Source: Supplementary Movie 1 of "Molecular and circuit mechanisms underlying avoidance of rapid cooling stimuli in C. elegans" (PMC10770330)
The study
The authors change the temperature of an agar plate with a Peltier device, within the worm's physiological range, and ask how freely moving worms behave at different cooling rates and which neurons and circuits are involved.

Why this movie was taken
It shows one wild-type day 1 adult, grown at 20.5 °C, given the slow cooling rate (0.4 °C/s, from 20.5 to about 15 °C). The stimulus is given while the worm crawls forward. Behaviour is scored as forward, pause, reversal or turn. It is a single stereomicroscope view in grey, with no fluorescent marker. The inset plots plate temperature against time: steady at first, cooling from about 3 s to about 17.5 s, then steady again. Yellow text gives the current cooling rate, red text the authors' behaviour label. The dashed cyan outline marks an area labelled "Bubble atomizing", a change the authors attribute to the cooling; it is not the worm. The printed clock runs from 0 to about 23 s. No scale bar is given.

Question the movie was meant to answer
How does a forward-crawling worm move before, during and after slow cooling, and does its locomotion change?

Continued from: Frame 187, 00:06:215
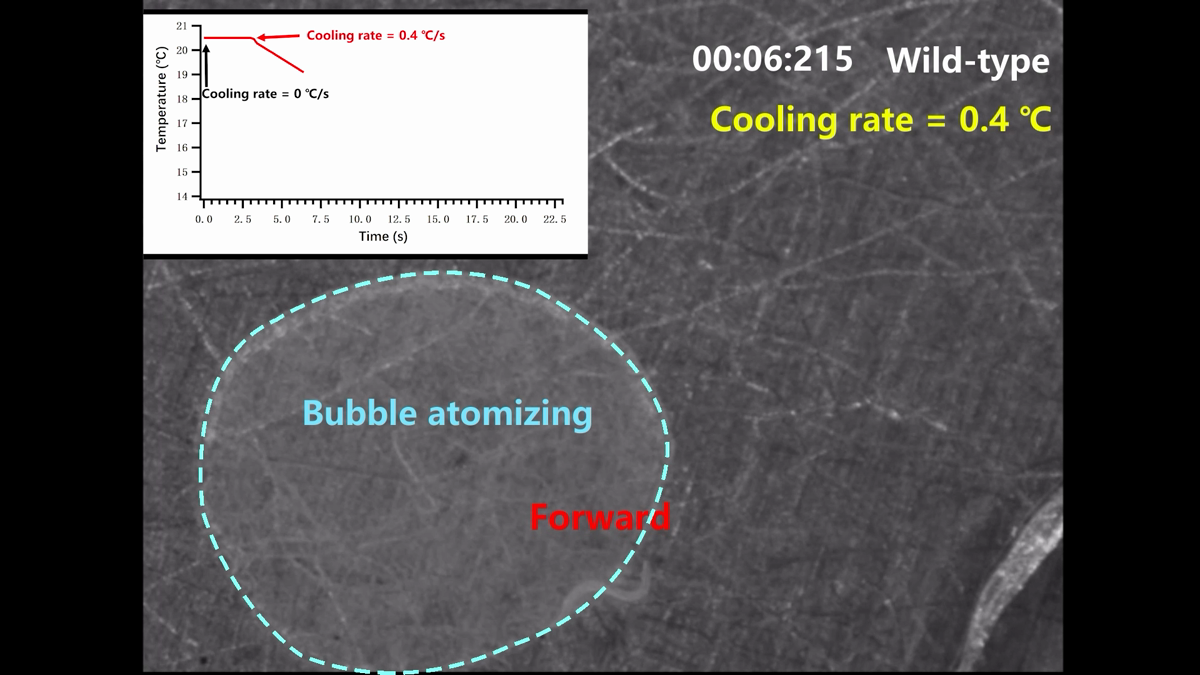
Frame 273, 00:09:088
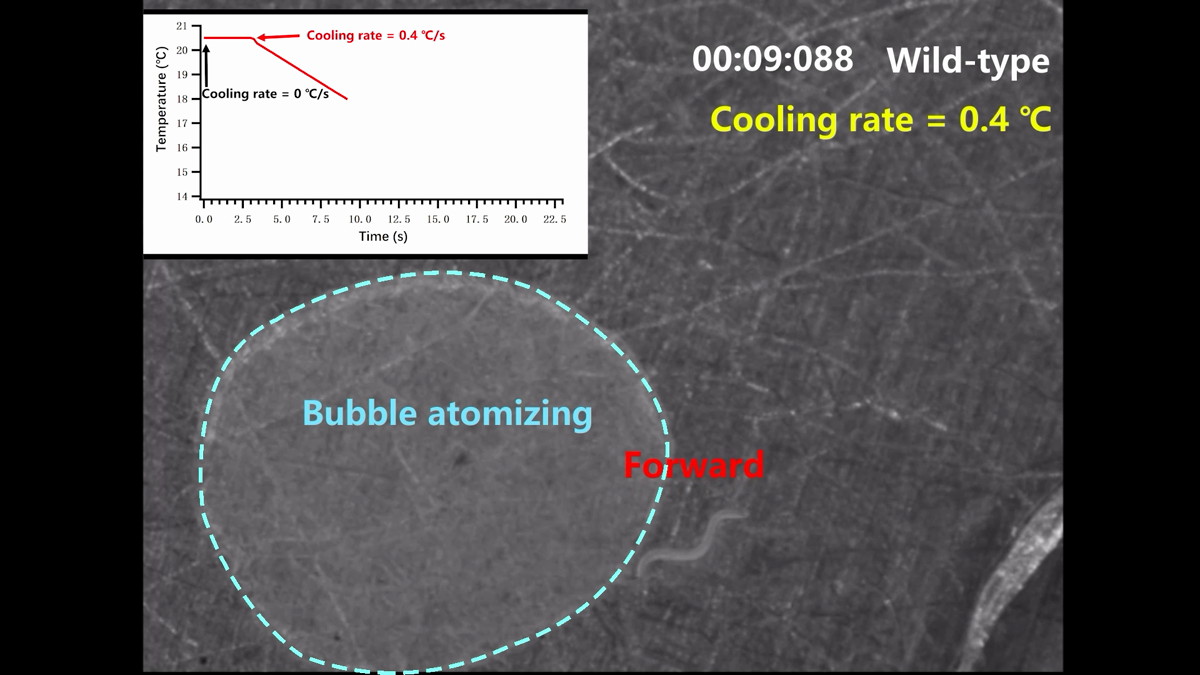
The worm is still in one continuous forward run after about 6 s of cooling, at roughly 18.0 °C, 2.5 °C below its growth temperature. The steep front bend noted last time was an undulation: the head swings to the opposite side, back again, then begins levelling out once more, about one cycle in 2 s. Each bend stays almost fixed on the agar while the body threads through it and the tail follows. Head bending, probably from head motor circuits, and tailward propagation through B-type motor neurons therefore remain coupled, with no pause or reversal.

Now clear of the haze, the worm can be measured better. It advances about 0.6–0.8 body lengths in 2.9 s, or 0.2–0.3 mm/s if 1 mm long, overlapping the baseline. At a Q10 of 2–3, direct cooling would cost about 15–25% of speed, so mild slowing is possible but unproven. Any thermosensory signal has not yet tipped the command circuits from forward to reversal, perhaps because this slow ramp is too weak or forward drive prevails.

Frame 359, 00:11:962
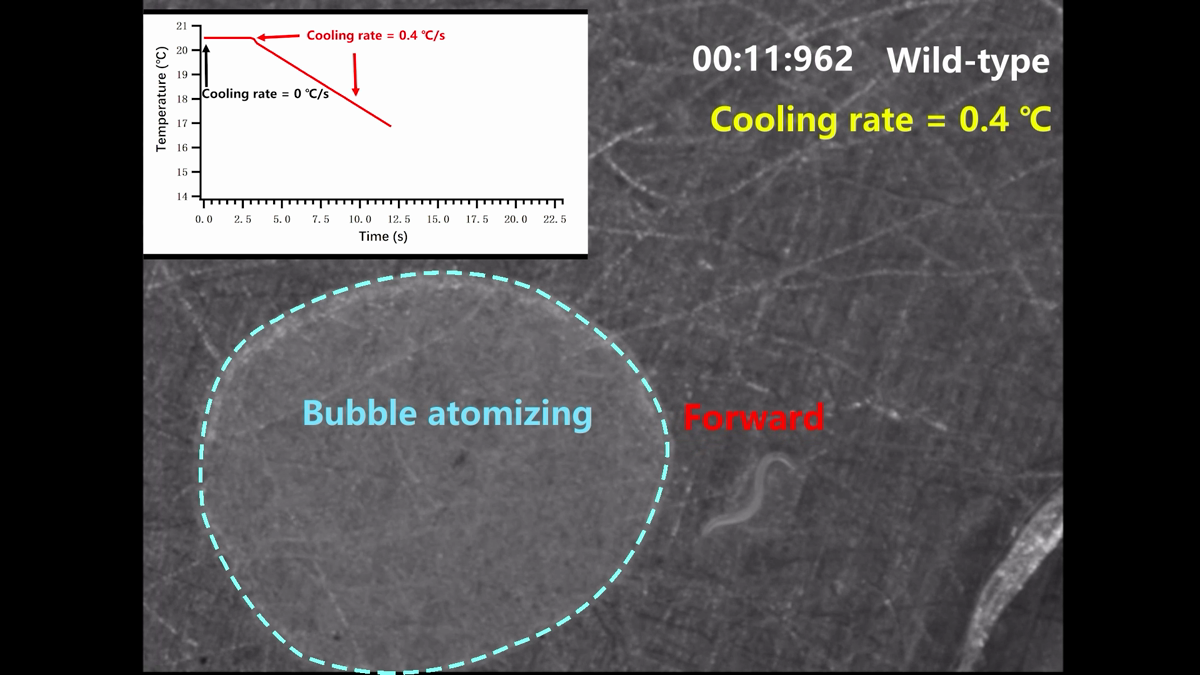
The worm is still running forward after about 9 s of cooling, at roughly 16.9 °C, 3.6 °C below its growth temperature, with no visible stop or backward step. Its head first swings steeply to one side, then hooks over to the other, while the previous bend moves back along the body and the tail follows it. Head bending and tailward propagation therefore stay coupled. The final hook is tight but well short of folding onto the body, so an undulation with some steering fits better than a committed turn.

The rhythm may be slowing: this head cycle takes nearly 3 s, against about 2 s before, and net advance is roughly 0.5–0.6 body lengths, about 0.2 mm/s for a 1 mm adult. Direct cooling at a Q10 of 2–3 would cost about 20–35% of speed, so the figures fit temperature-limited muscle and synapses. One cycle is weak evidence, though, and sensory modulation of forward drive could look the same. The forward command state probably persists, perhaps at a lower pace.

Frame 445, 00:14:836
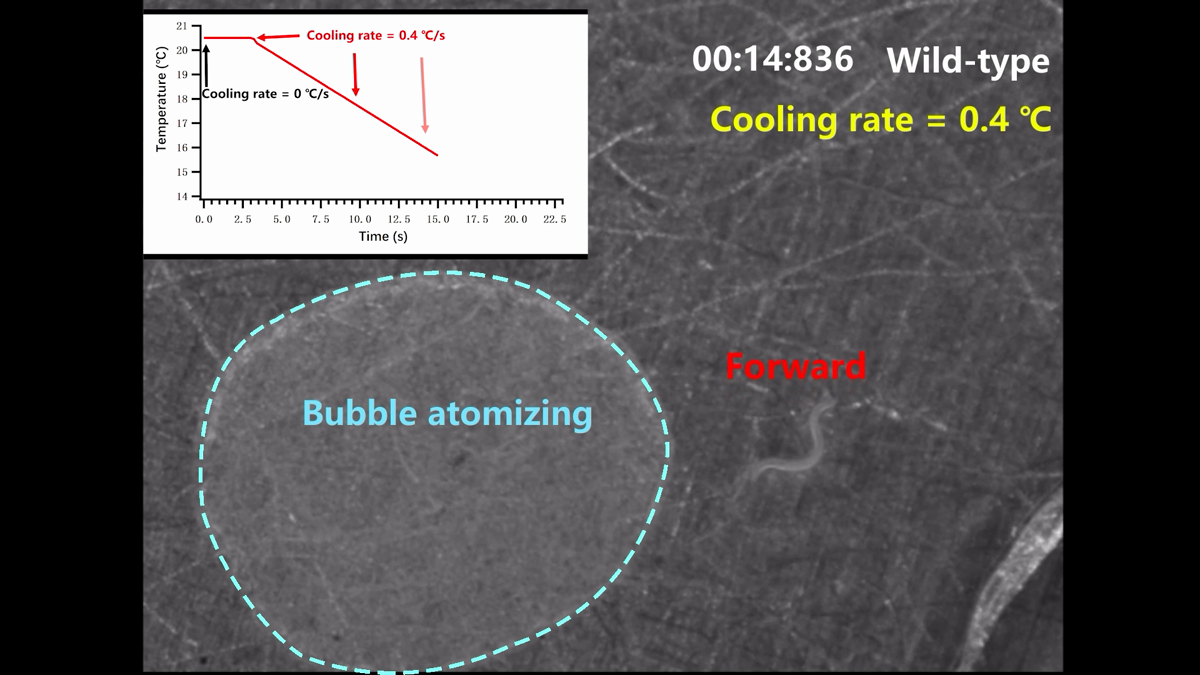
The worm is still in its forward run after nearly 12 s of cooling, at about 15.7 °C, and it now crawls at a slower rhythm than before cooling. Its head unhooks, sweeps to the opposite side until it points steeply away from the old heading, then curls back, nearly one full cycle in 2.9 s. The previous head bend stays almost fixed on the agar while the body threads through it, ending near the tail. Head bending and tailward propagation thus remain coupled, with no visible pause or backward step.

The worm advances about 0.6 body lengths along its path in 2.9 s, roughly 0.2 mm/s for a 1 mm adult, against about 0.3 at baseline, while each cycle takes nearly 3 s against about 2 s. A 4.8 °C drop at a Q10 of 2–3 would cost about 30–40% of speed, so direct cooling of muscle and synapses could account for this. Weaker sensory drive onto forward circuits remains possible. The nearly right-angled front bend changes heading, but it opens into a normal wave, so it looks like steering within a forward state rather than a committed turn.

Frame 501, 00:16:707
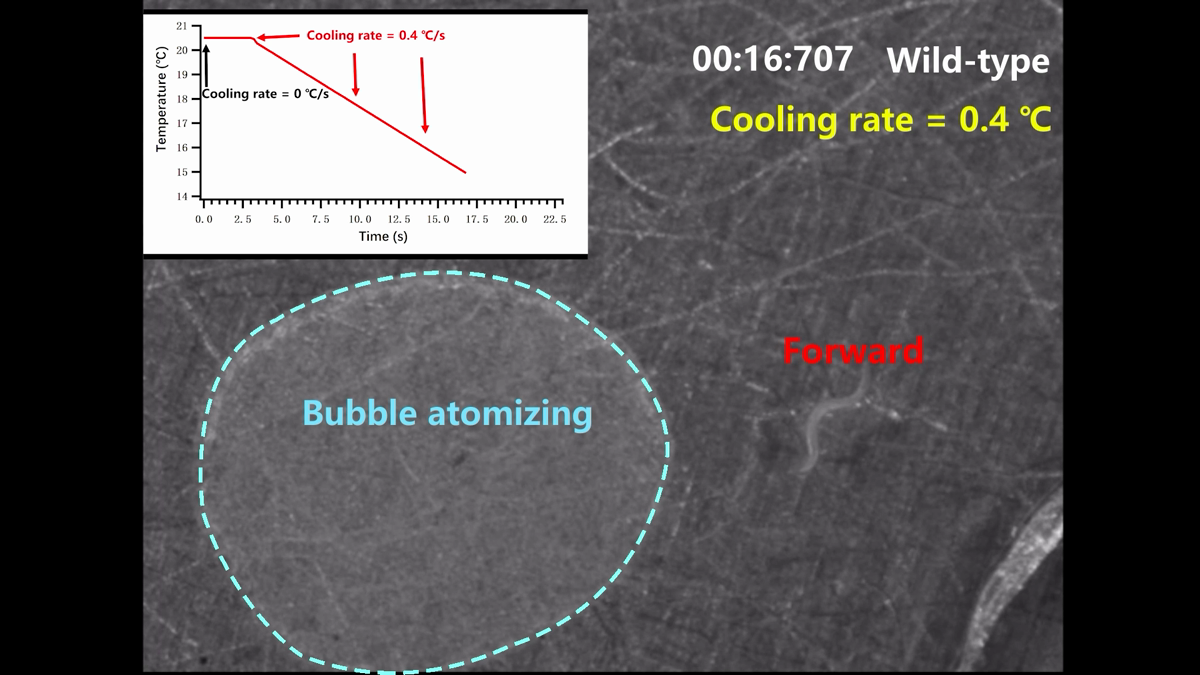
The worm keeps its forward run almost to the end of the ramp, at about 15.0 °C, 5.5 °C below its growth temperature, and its pace is now clearly below baseline. Its head completes the bend it was starting, then swings back steeply to the other side. The bend behind it stays nearly fixed while the body threads through, and the tail draws in behind it. Wave initiation and tailward propagation are therefore still coupled, probably through head motor circuits and B-type motor neurons.

Progress is uneven: the head tip, partly hidden by the label, advances little in the last 0.7 s while the tail creeps on, so this is not a clear pause. Net advance is roughly a third of a body length in 1.9 s, just under 0.2 mm/s for a 1 mm adult, about a third or more below the pre-cooling run. A direct cold effect at a Q10 of 2–3 would cost about 30–45%, so it could explain the slowing, though one worm cannot exclude sensory modulation or normal drift in pace. Cooling has not visibly shifted the command state to reversal.

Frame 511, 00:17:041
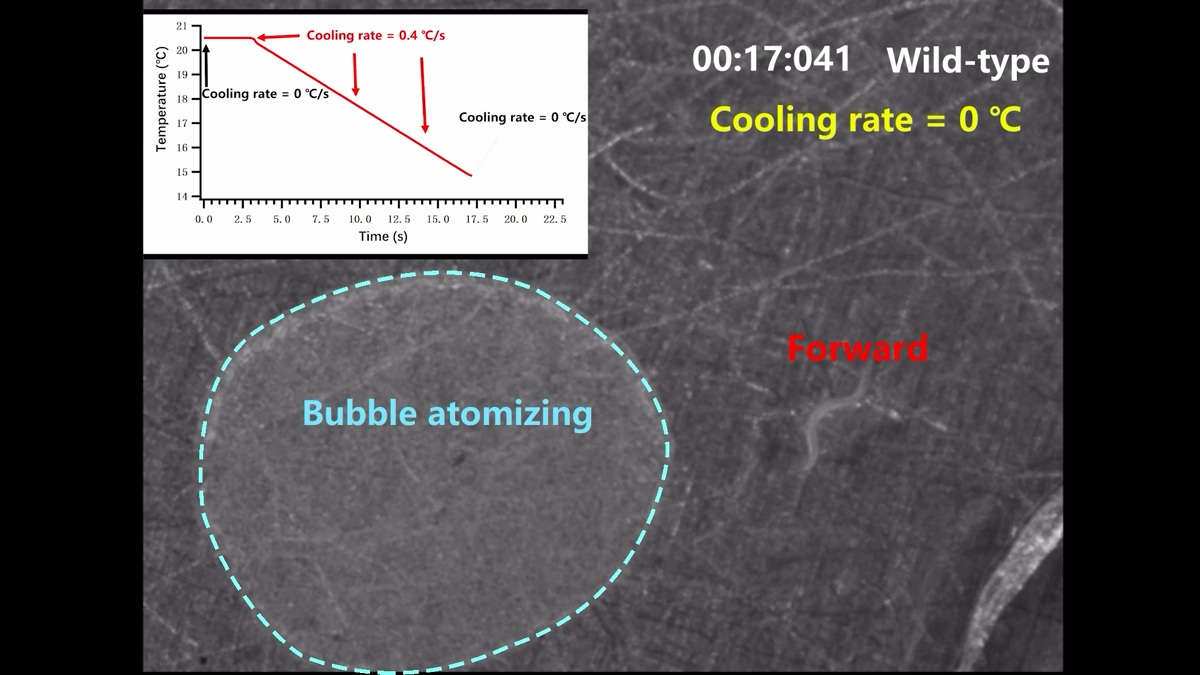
Cooling is ending, and the worm is still in its forward state at about 14.8 °C, 5.7 °C below its growth temperature. It shows no backward step or fold. Its mid-body bends hold their place while the tail tip draws in by perhaps a few percent of body length. That is compatible with slow tailward wave propagation, but the tip is too faint to give a speed over 0.33 s. The head keeps its steep bend, with its tip partly hidden by the label, so I cannot tell whether it is advancing.

The end of the ramp helps separate the two explanations. A sensory signal tuned to the rate of cooling should now fade, whereas direct cold effects on muscle and synapses should persist while the plate stays near 15 °C. In other work, AFD is largely quiet this far below cultivation temperature, so it is probably contributing little here. Recovery of pace while still cold would favour rate sensing; a steady slow crawl would favour direct cold effects, though sensing of absolute temperature could look the same.

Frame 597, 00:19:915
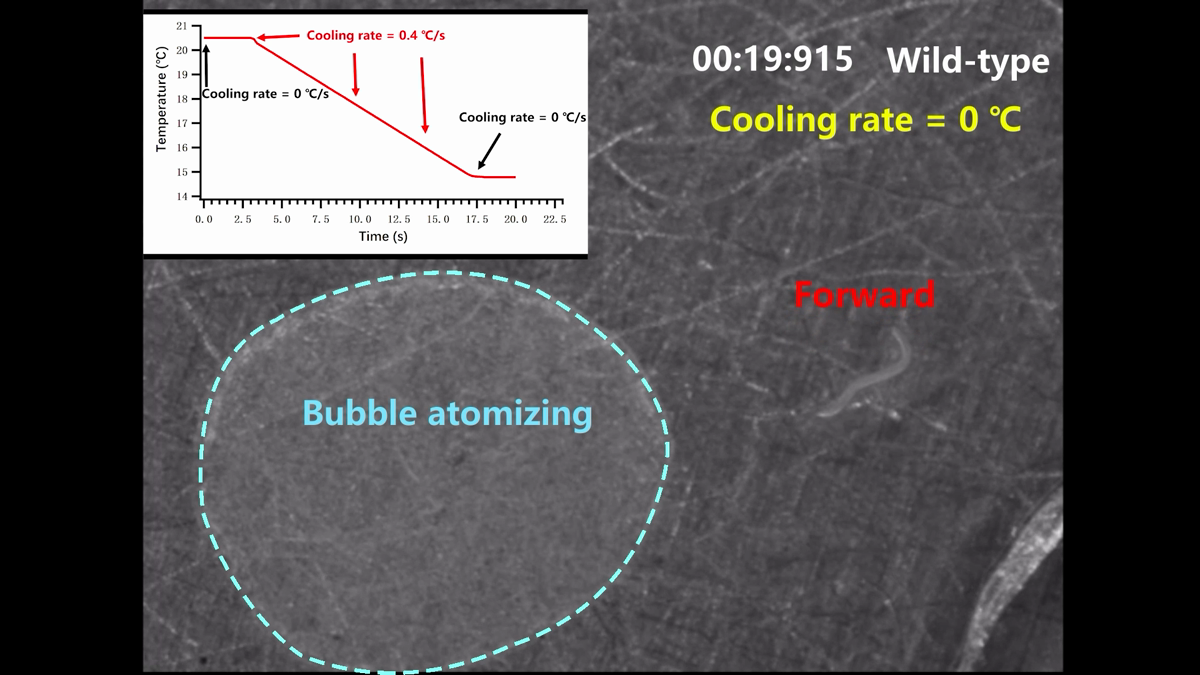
The worm stays in its forward run through nearly 3 s of steady cold at about 14.8 °C, so the end of cooling triggers no visible reversal or turn. Its head swings over to one side, then bends steeply back and hooks toward the other. The body follows through the older bend and the tail straightens as it passes out of it. Bend initiation and tailward propagation are still coupled at this temperature.

The tail barely advances for the first second while the head sweeps sideways, then moves faster. Net advance is roughly half a body length, or 0.15–0.2 mm/s for a 1 mm adult, and the head cycle takes about 3 s, against about 2 s early in the ramp. This sustained slower rhythm fits direct cold limits on muscle and synapses, or sensing of absolute temperature. The later quickening could be early recovery after cooling stopped, but uneven frame timing and normal variation in the tail's advance are equally plausible, so rate sensing is not excluded.

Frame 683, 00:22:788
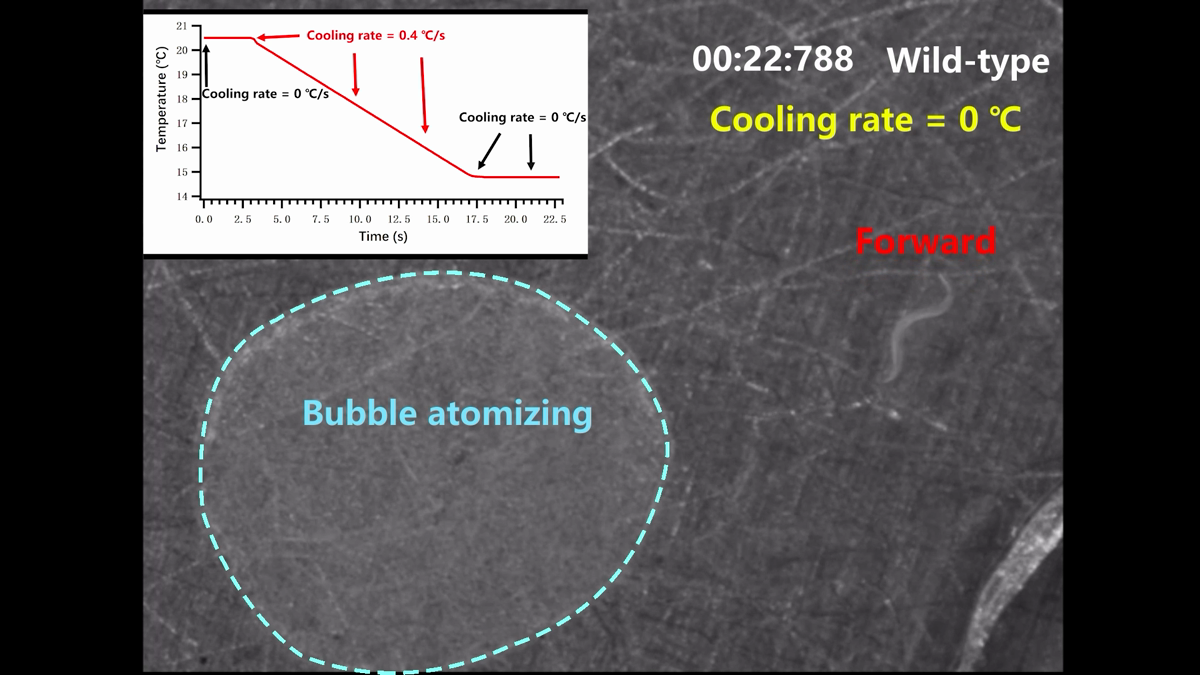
The worm is still in the same forward run after more than 5 s of steady cold at about 14.8 °C, with no pause, backward step or fold. Its hooked head straightens, reaches steeply to the opposite side, then hooks back again, one full cycle in nearly 3 s. The bend that lay just behind the head stays almost fixed on the agar and is now close to the tail, so tailward propagation remains efficient.

The worm advances about half a body length, near 0.2 mm/s if 1 mm long, essentially as in the previous interval. That weakens my suggestion that the late quickening was recovery, and with it transient rate sensing as the cause of the slower rhythm. Direct cold limits on neurons and muscle, or absolute-temperature sensing, fit better. Normal variation remains possible in one worm.

In this animal, slow cooling never visibly displaced the forward command state, probably because any sensory drive towards reversal circuits stayed too weak.

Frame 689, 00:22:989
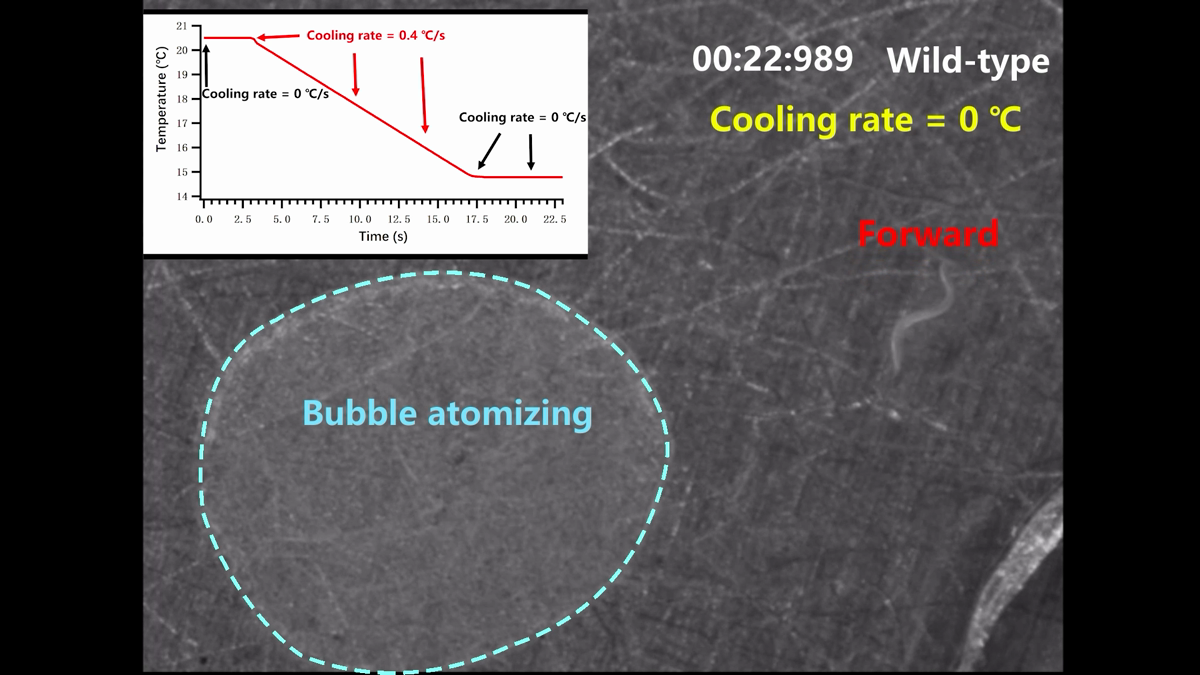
The worm ends the recording still crawling forward, after about 5.5 s of steady cold at 14.8 °C. Its head tip extends while the hook begins to open, and its tail tip slides up and loses its small terminal curl. The two main bends stay nearly fixed on the agar. The last contraction wave is therefore leaving at the tail while the head muscles probably begin switching sides for the next bend, so the forward rhythm still runs from end to end.

The advance is roughly 7–9% of body length, nearly all of it in one short step. The camera picture renews only about every 0.27 s, so this is ordinary crawling and does not revive the idea of recovery after cooling.

The authors' companion recordings bear on why the forward state held. With the same slow ramp, the calcium signal of the nociceptor ASH shows no rise in their example worm, whereas with 2.7 °C/s it climbs, and a crawling worm pauses and then backs up. Weak ASH drive onto reversal circuits is therefore a likely reason for this worm's steady run, although other cold-sensing cells were not recorded here and their output could still be outweighed downstream.

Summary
This adult crawls by passing alternating dorsal and ventral muscle contractions from head to tail. Known forward-biasing interneurons (AVB, PVC), B-type motor neurons and proprioceptive coupling probably sustain this rhythm, though no neural activity is visible. At 20.5 °C (0–3 s) the worm runs forward with bends nearly fixed on the agar, so little thrust slips. Cooling from 3 s triggers no visible reversal, committed turn or clear pause, and pace stays at baseline for about 3 s: about 0.3 body lengths/s both before cooling and from 3 to 6.2 s. Later the rhythm slows gradually. Advance along the path is about 0.2 body lengths/s from 6.2 to 16.7 s and about 0.16 from 16.7 to 23 s, and head cycles lengthen from about 2 s to about 3 s. The slowest stretch is the second or so after the ramp ends near 17 s, when the tail moves at about a third of baseline pace while the head still swings. The slower forward run then continues at 14.8 °C.

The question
The worm moves forward before, during and after slow cooling, with no visible change of behavioural state. This is clear in the frames at 2.07 s (baseline), 6.22 and 16.71 s (cooling) and 22.99 s (steady cold), all labelled "Forward". Its pace does fall, by roughly 45%, seen both in the tail's advance and in displacement of the whole body, though the baseline is only 3 s long. A contrasting movie shows that this assay can reveal a response: a worm cooled at 2.7 °C/s pauses, then backs up. The movie therefore answers the question for this animal. One worm, a camera picture renewed only about every 0.27 s and no constant-temperature control mean that a very brief pause could be missed and cooling cannot be proved to cause the slowing. It cannot identify neurons or show that slow cooling generally spares forward movement.

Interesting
1. The worm slows mainly in rhythm: advance per head cycle stays near 0.5–0.6 body lengths, with little slip. Cold may lower oscillator frequency while leaving coordination intact. Confidence is moderate. Tracking midlines at several temperatures, with constant-temperature controls, would test it.

2. The reversal switch seems to depend on cooling rate, while pace follows temperature. In the authors' example recordings ASH calcium shows no rise during the slow ramp, only a steady fall in signal, but climbs during 2.7 °C/s cooling over a similar range. The slow pace here persists for over 5 s after cooling stops, which favours direct cold effects on nerve and muscle (a Q10 of 2–3 predicts 33–47% slowing) or absolute-temperature sensing over transient rate sensing. Confidence is moderate for the rate dependence and moderate to low for the cause of slowing, as slow sensory adaptation could look the same. Longer holds, rewarming, and ASH-silenced or AFD-ablated worms would help.

3. The path curves by roughly 55°, most of it before about 12 s, without a sharp turn. This could be steering along a thermal gradient, a dorsoventral bias or chance. Confidence is high for the curve and low for its cause. Mapping plate temperature and tracking many worms, with ventral side identified, would distinguish these.

